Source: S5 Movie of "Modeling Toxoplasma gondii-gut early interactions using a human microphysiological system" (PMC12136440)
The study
The authors examine early intestinal infection by the cyst stage (bradyzoites) of the parasite Toxoplasma gondii, using orally infected mice, flat cell cultures and human gut-on-chip devices.

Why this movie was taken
To help choose a host cell for the devices, three human cell types (HFF fibroblasts, Caco-2 and HIEC-6) were infected in ordinary flat cultures and compared. This movie shows HIEC-6 intestinal epithelial cells, seeded under-confluent. Bradyzoites of strain ME49 mCherry were isolated from cysts in mouse brains, treated with pepsin for 30 min and added to the cells. Orange-red is mCherry carried by the parasites; it is not used here to tell parasite stages apart. The host cells are unlabelled and appear in grey transmitted light. Single panel, Incucyte incubator microscope. The printed clock runs from 3 d 12 h to 6 d 18 h; the frame interval is not stated. Field 0.88 x 0.65 mm; scale bar 200 µm.

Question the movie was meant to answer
What happens to the parasite signal and to the HIEC-6 cells over these days of infection, if anything?

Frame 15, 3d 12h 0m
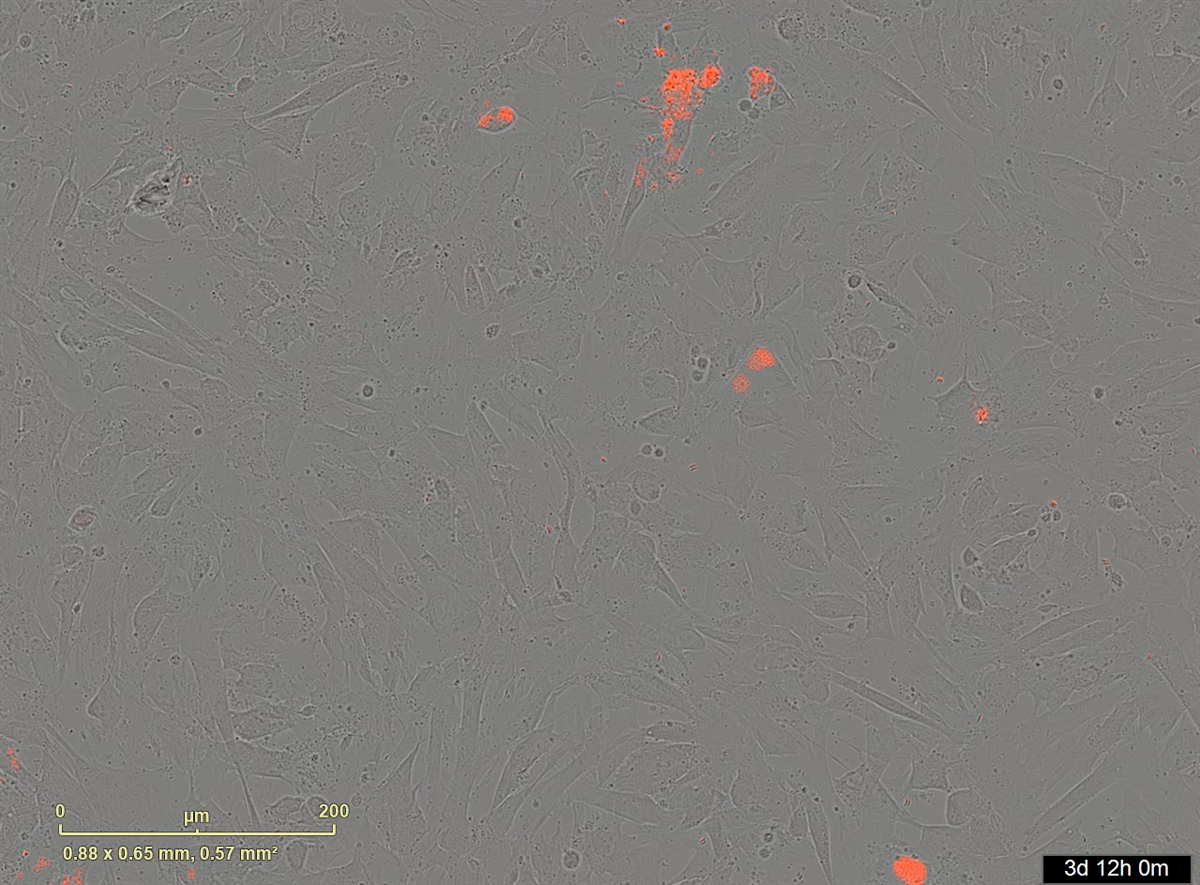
Toxoplasma can multiply only inside a host cell. It pushes in, encloses itself in a parasitophorous vacuole, divides there by repeatedly forming two daughters within each mother, then breaks out, usually destroying the host, and invades neighbours. Bradyzoites, the slow-growing cyst form, withstand pepsin as they would in the stomach; in other work, they commonly convert to fast-dividing tachyzoites after entering new cells. The mCherry signal reports where parasites are and roughly how many, not their stage. The hosts, HIEC-6, are non-transformed, crypt-like human intestinal cells, and the test is whether they sustain repeated rounds of this cycle.

At three and a half days, infection is established but patchy. Most host cells are flat, spread or spindle-shaped and attached, with only scattered rounded ones. Parasites fill a few compact, grainy foci about 10–20 µm across, which fit vacuoles packed with progeny from local division. Tiny single or paired spots elsewhere probably mark lone parasites or young vacuoles. The largest group, strung over roughly 90 µm, is looser and probably reflects parasites that have left a vacuole and settled nearby, although several adjacent infected cells could look the same. One frame cannot separate growth from the initial inoculum's distribution.

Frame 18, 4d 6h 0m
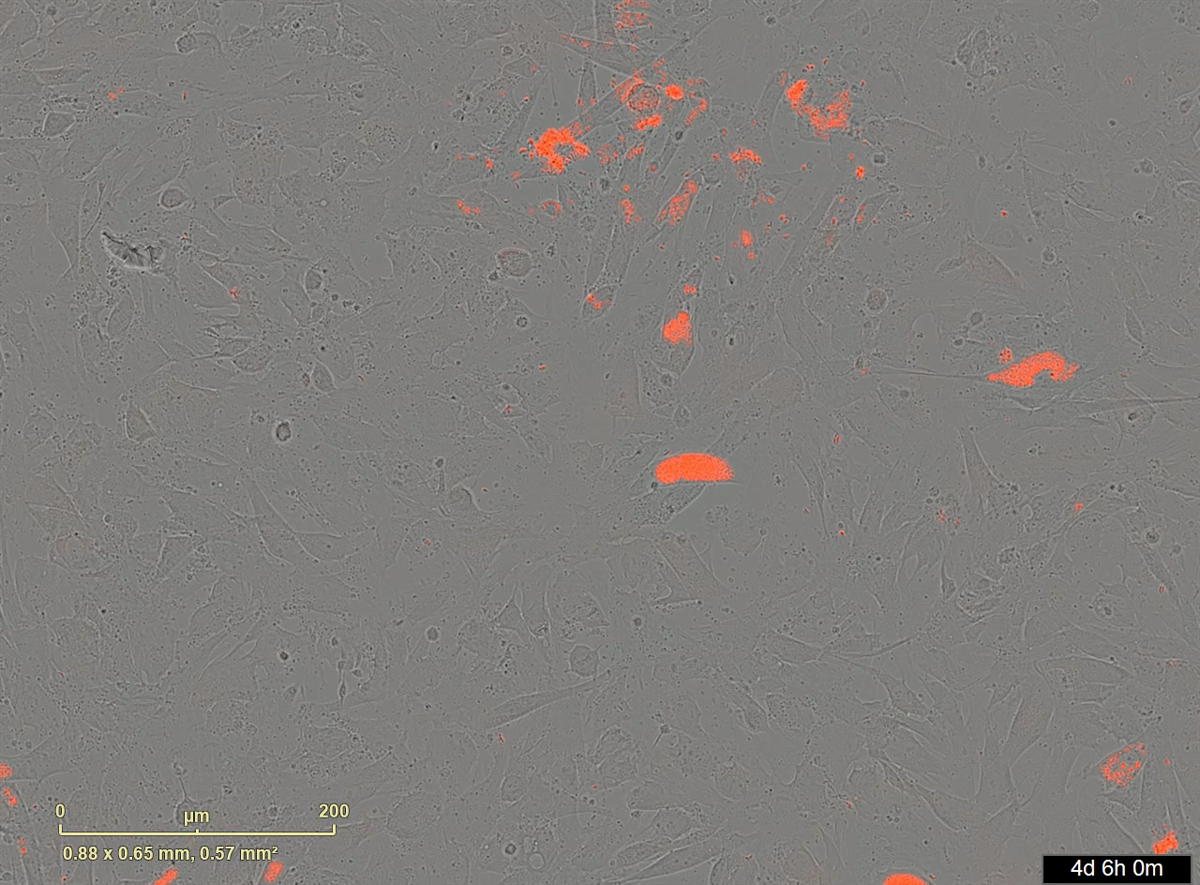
The parasites are now both multiplying inside host cells and colonizing new ones, so local growth, which the first frame could not establish, is supported. Parasite-covered area rises about 2.7-fold in these 18 hours. One packed host near the centre can be followed from 3d 18h: parasites fill a rod about 38 µm long, then a ball 21 µm wide, then an elongated mass nearly 60 µm long. Its projected load grows about 2.4-fold, but mostly after the ball stage, so host shape contributes. It may descend from the two grainy clusters seen there at 3d 12h, although a second infected host also lies close to that place. In another host, parasites come to surround a dark area, probably the nucleus, before the mass turns ragged, perhaps as the cell starts to rupture.

Around the original loose group, small new clusters now lie in separate spindle-shaped cells across some 250–300 µm, best explained by exit and reinvasion, although migrating infected hosts could carry parasites too. Exit takes minutes in other work and is not caught here. Two to three tachyzoite doublings would fit 18 hours, but stage is not shown. Most hosts remain attached and spread, so damage is still local.

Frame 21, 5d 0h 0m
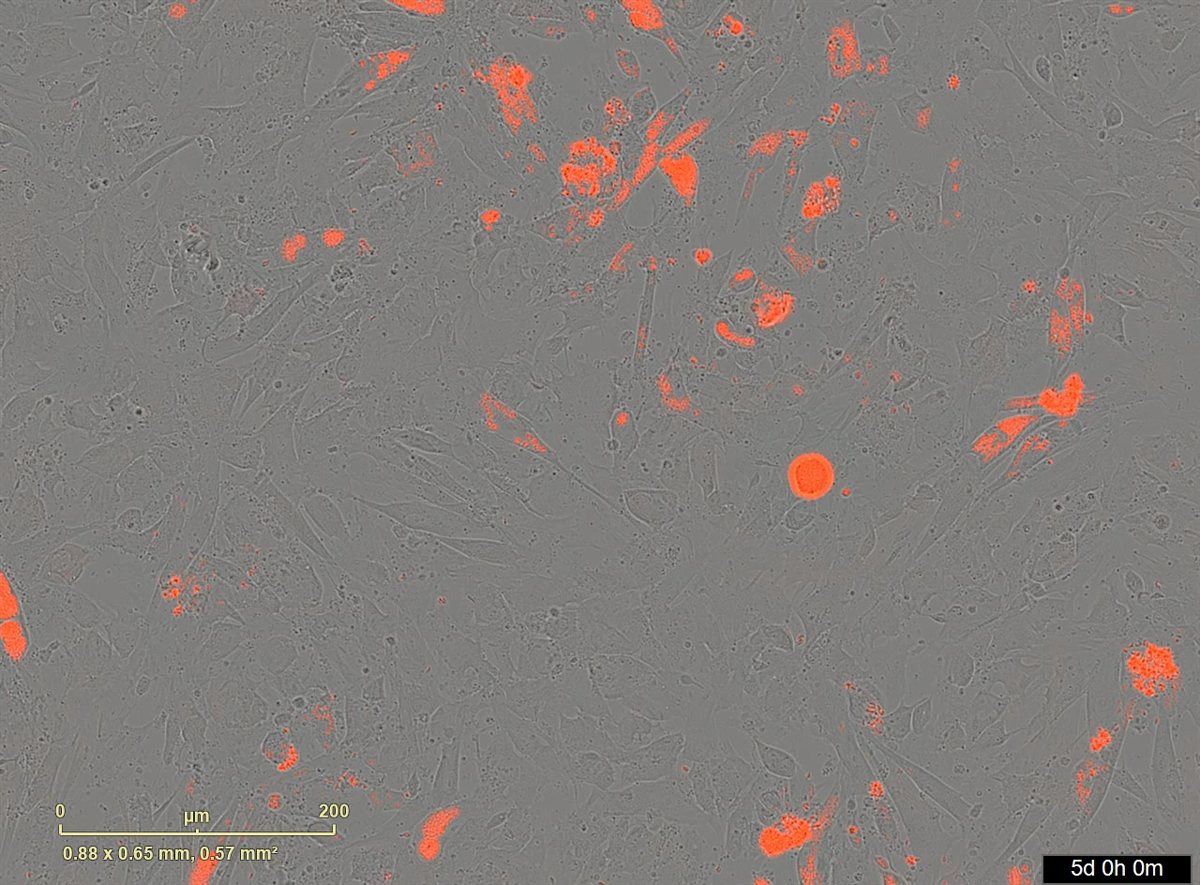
The parasites are now completing growth-and-spread cycles in several places, and infection is moving beyond the original group. One distant host whose parasites curved around a probable nucleus carries a thicker crescent by 4d 18h, then a ragged mass with small spots nearby at 5d 0h. This fits growth followed by rupture, although rupture itself is not caught. Around the heavily loaded cell on the right, spindle-shaped neighbours now hold parasites, as expected if escaping progeny invade what they meet first. New clusters in formerly sparse areas could come from longer-range escape or from infected hosts moving in.

The packed central host has not visibly burst. It contracts from a mass about 47 by 36 µm at 4d 12h to a smooth sphere about 35 µm wide, so it has probably lost most of its adhesion while its membrane still holds; its bright rim may be optical. It also shifts roughly 85 µm, but the field itself moved about half of that, leaving some 40 µm of its own. Many hosts remain spread and attached, leaving room for further rounds.

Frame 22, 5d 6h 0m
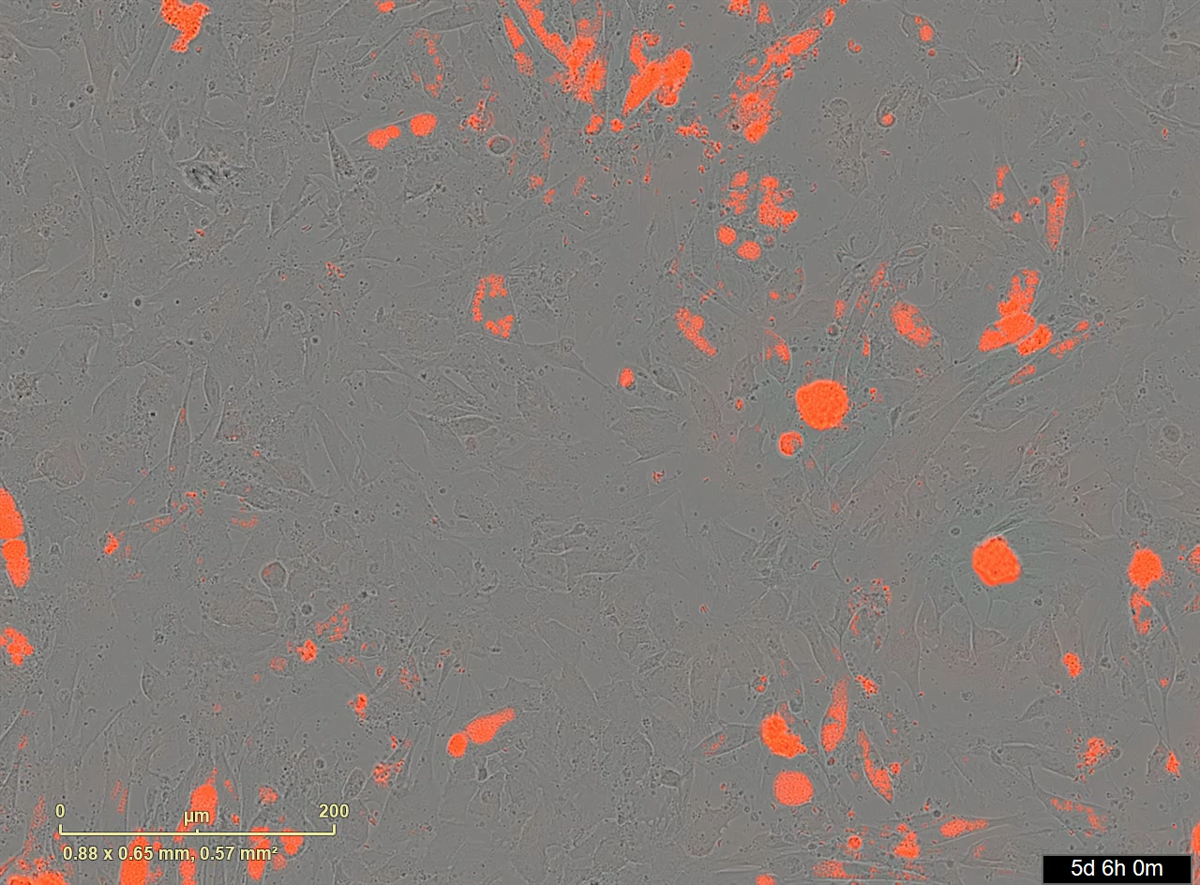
Parasites are filling the hosts they recently entered, so the second round of infection is maturing. On the right, spindle-shaped neighbours of the heavily loaded cell held loose grains at 5d 0h and now carry dense clusters, which fits division within new vacuoles, perhaps with further invasion.

The spherical host remains packed but is now lumpier and slightly larger, about 39 µm across; its parasites still appear contained. The whole field has shifted by roughly 65 µm, bringing infected cells into view at the bottom, and once this is allowed for the sphere has moved only about 10 µm, so it may still be tethered. A second rounded host, similarly full and about 36 µm across, sits where no comparable infected cell was seen. Six hours is probably too short to build that load from a few parasites, so it more likely detached elsewhere and drifted in. Detached hosts could therefore carry infection across the dish.

Many uninfected-looking hosts remain spread, so damage is still patchy.

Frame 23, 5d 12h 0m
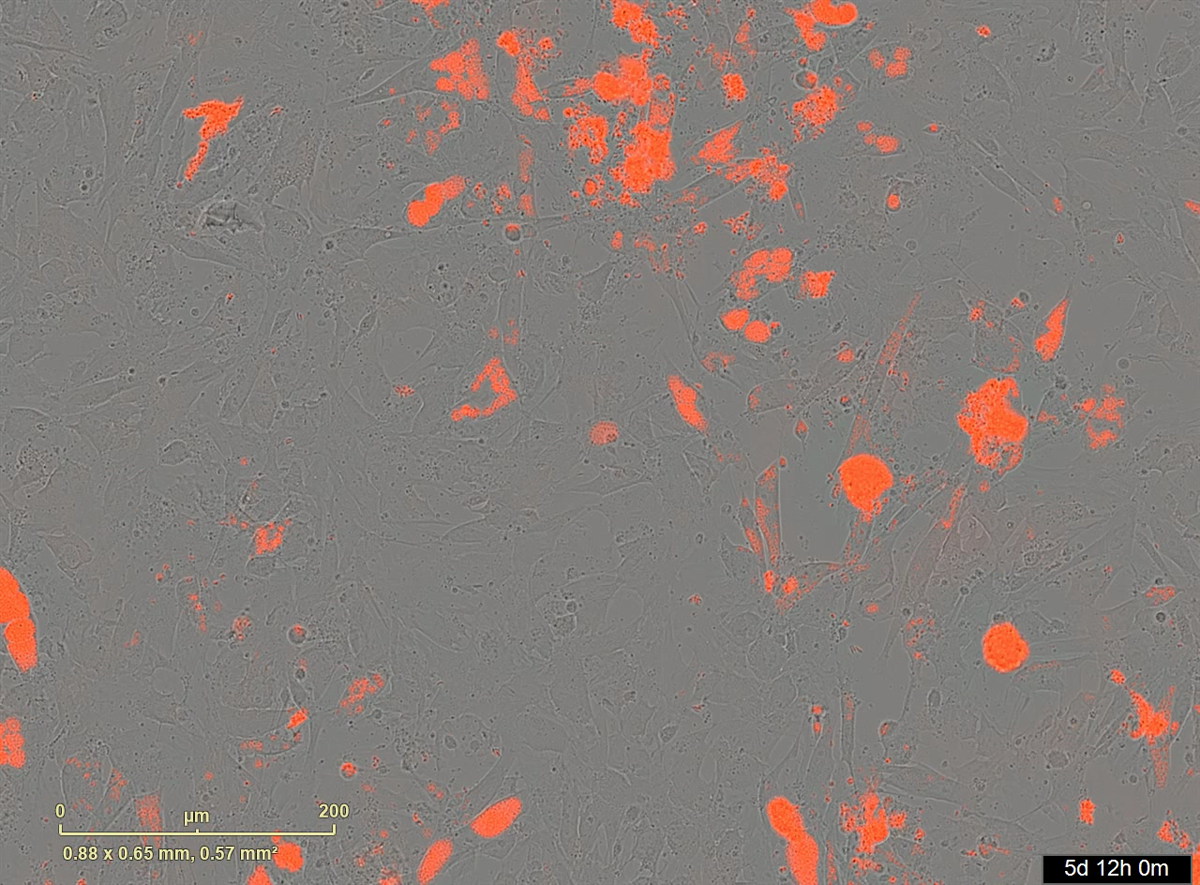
More infected hosts now seem to be reaching the end of the cycle, and escaping parasites are supplying the next round. The heavily loaded cell on the right changes from compact, smooth-sided lobes into a ragged, grainy cloud about 50–65 µm across, as expected if its membrane has failed and parasites are spilling out. An oval infected host nearby is gone, with scattered grains and debris roughly where it lay, so it probably lysed. The larger sphere now has grains at its lower edge: perhaps an early leak, or remains of the small infected cell that sat beside it.

Younger infections are still filling: one spindle-shaped host goes from loose grains to a dense mass, which fits division inside it.

After allowing for another field shift of about 60 µm, the second sphere has hardly moved, while the larger one has moved nearly 30 µm relative to its surroundings. Rounded hosts can therefore be displaced locally, but this is far short of carrying infection across the dish. Many hosts without visible parasites remain spread.

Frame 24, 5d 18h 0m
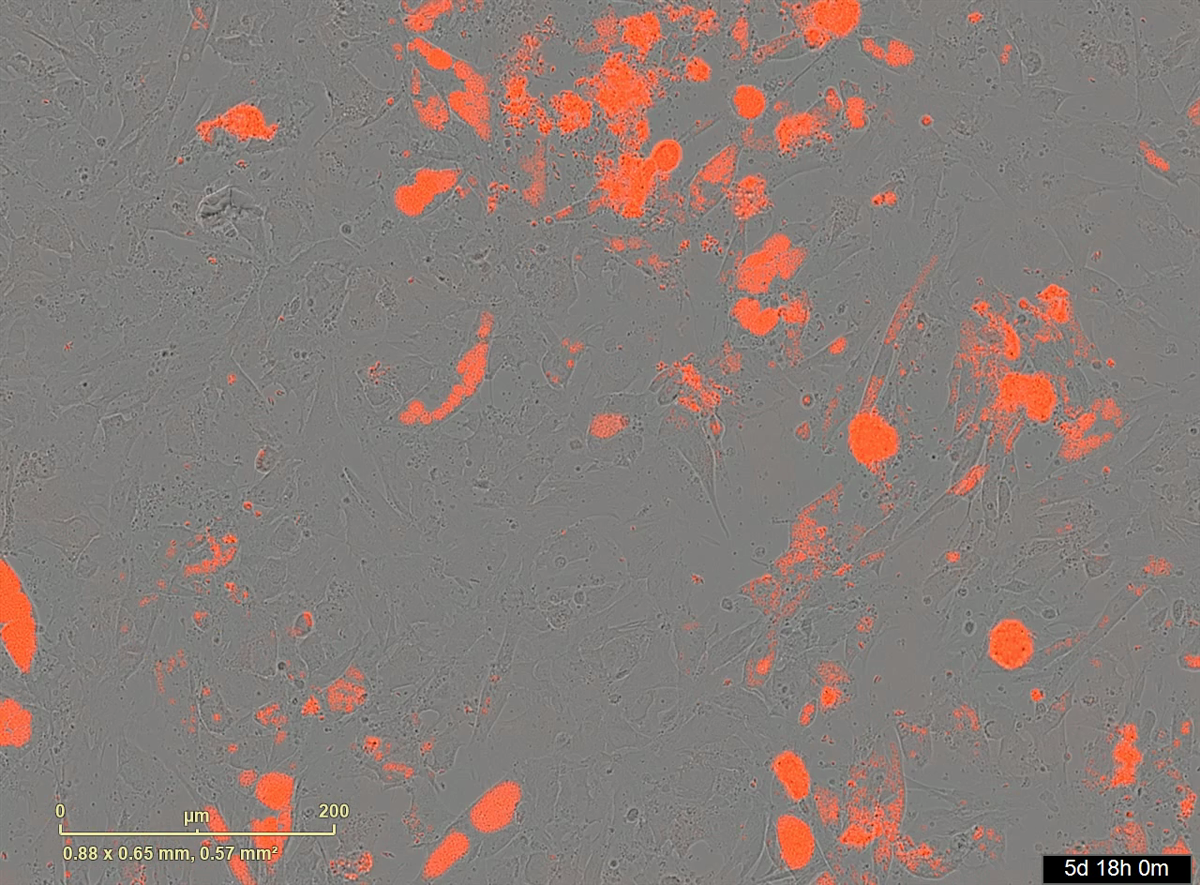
Released parasites are now occupying the hosts around ruptured cells, linking one cycle to the next. The ragged cloud on the right has shrunk to a lobed core, while fine grains fan through the spindle-shaped cells beside it, often in lines along their length. This fits invasion after escape, though some grains may still lie on or between cells. A similar fan replaces a clumped mass near the bottom.

Near the centre, a smooth, packed spindle-shaped host becomes scattered clumps and debris across about 50 µm, so it probably lysed within these six hours.

Other infected hosts are still intact but losing their spread shape: a branched one at upper left contracts to a compact mass, and smooth, full spheres appear in the original group. The larger sphere remains packed despite the grains at its edge, so any leak is slow or those grains came from elsewhere. Many hosts without visible parasites remain spread.

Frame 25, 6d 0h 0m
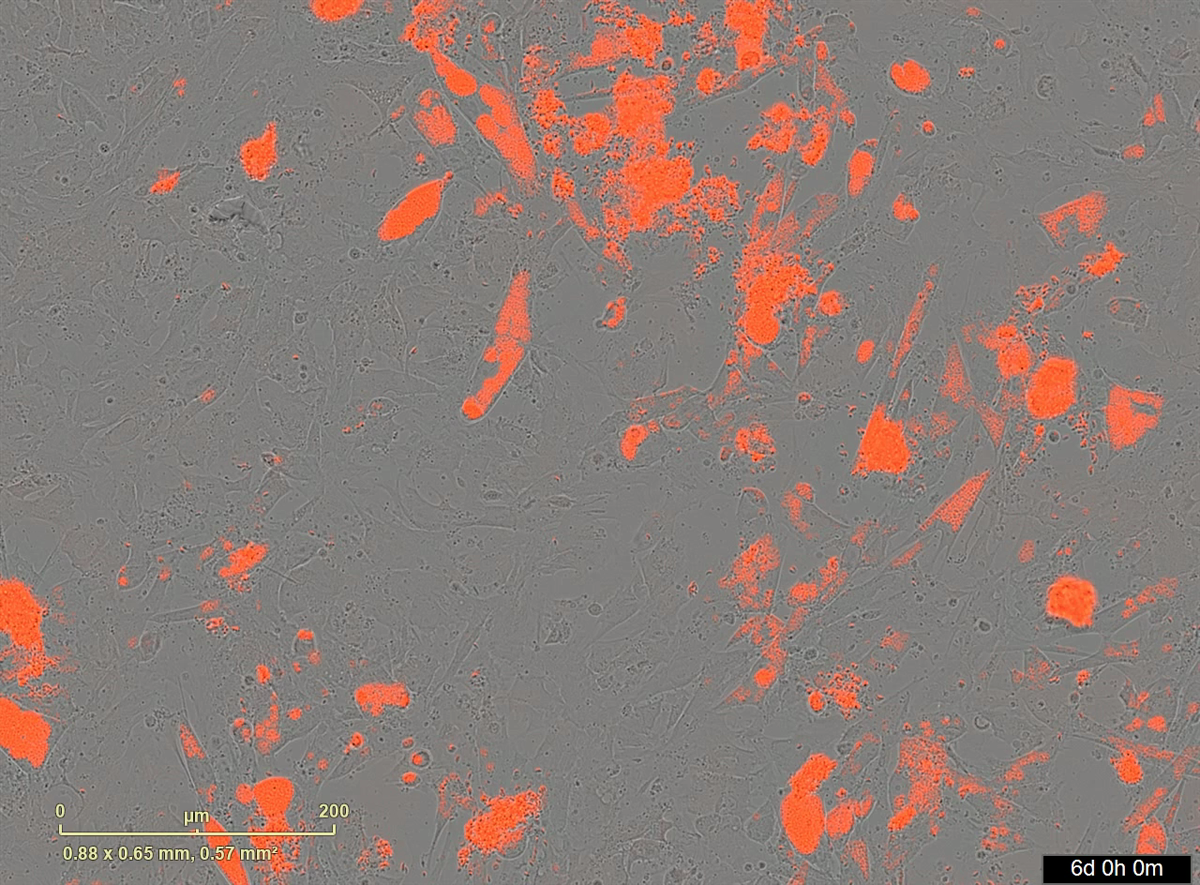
Rupture and reinvasion are now overlapping across the field, so infection is advancing as several unsynchronised cycles. Just below the original group, smooth, lobed, packed hosts have become a ragged, grainy cloud, while spindle-shaped cells beside it now carry lines of grains. This fits lysis followed by invasion, though some grains may lie on cell surfaces. A smooth oval host near the bottom likewise becomes a ragged mass about 55 µm across, and one at the left edge sheds grains, so their membranes have probably failed.

On the right, spindle and wedge-shaped hosts fill further, as expected from division within recently invaded cells. A bent, packed host at upper left straightens into a smooth spindle, suggesting that heavily loaded hosts can still change shape and adhere.

The larger sphere loses its round outline and becomes an angular packed mass about 45 µm across with grains at its foot; it may be gripping the dish again or beginning to spill. The second sphere, now indented, appears to have moved about 55 µm while nearby landmarks shifted only slightly, which strengthens the drifting-host idea. Many hosts to the left and centre still show no parasites.

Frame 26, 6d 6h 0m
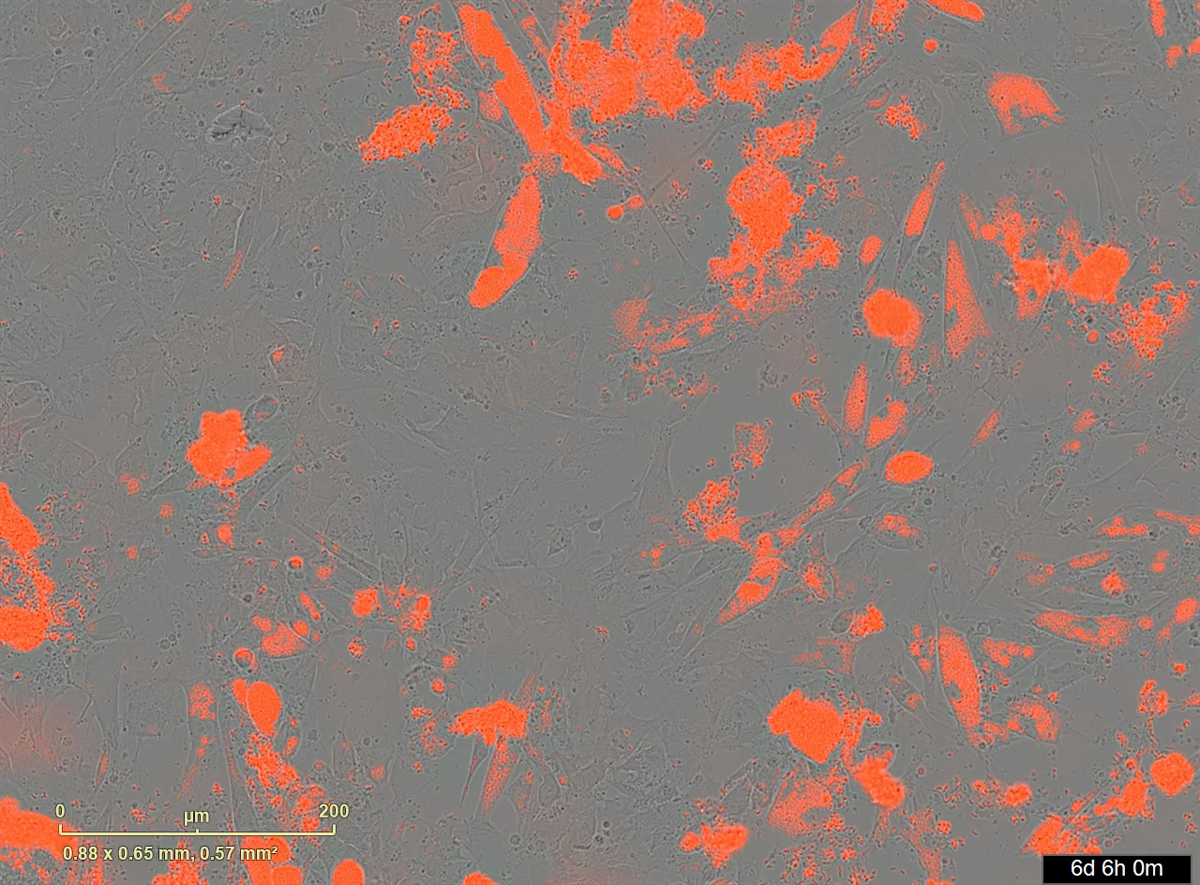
Growth, lysis and reinvasion continue side by side. The packed spindle-shaped host at upper left, which had looked smooth and adherent, is now a ragged, grainy mass, so its membrane has probably failed. A wedge-shaped host at far right also appears to break into loose clumps. Nearby, another wedge goes from sparse grains to a dense load along roughly 85 µm, leaving a clear notch that may be the nucleus. This fits continued division, perhaps with further invasion, while the host stays spread.

After a field shift of about 65 µm, two packed, compact hosts, the second sphere toward the lower right and another at upper left, are missing without comparable grain clouds in their places. On the left, a lobed mass about 60 µm across has replaced a much smaller cluster, too large an increase for division alone in six hours. Detached hosts may therefore be drifting and settling, as suggested before, though identities cannot be traced. The larger sphere's host persists as a lumpy, packed body. Many hosts to the left and centre still lack visible parasites.

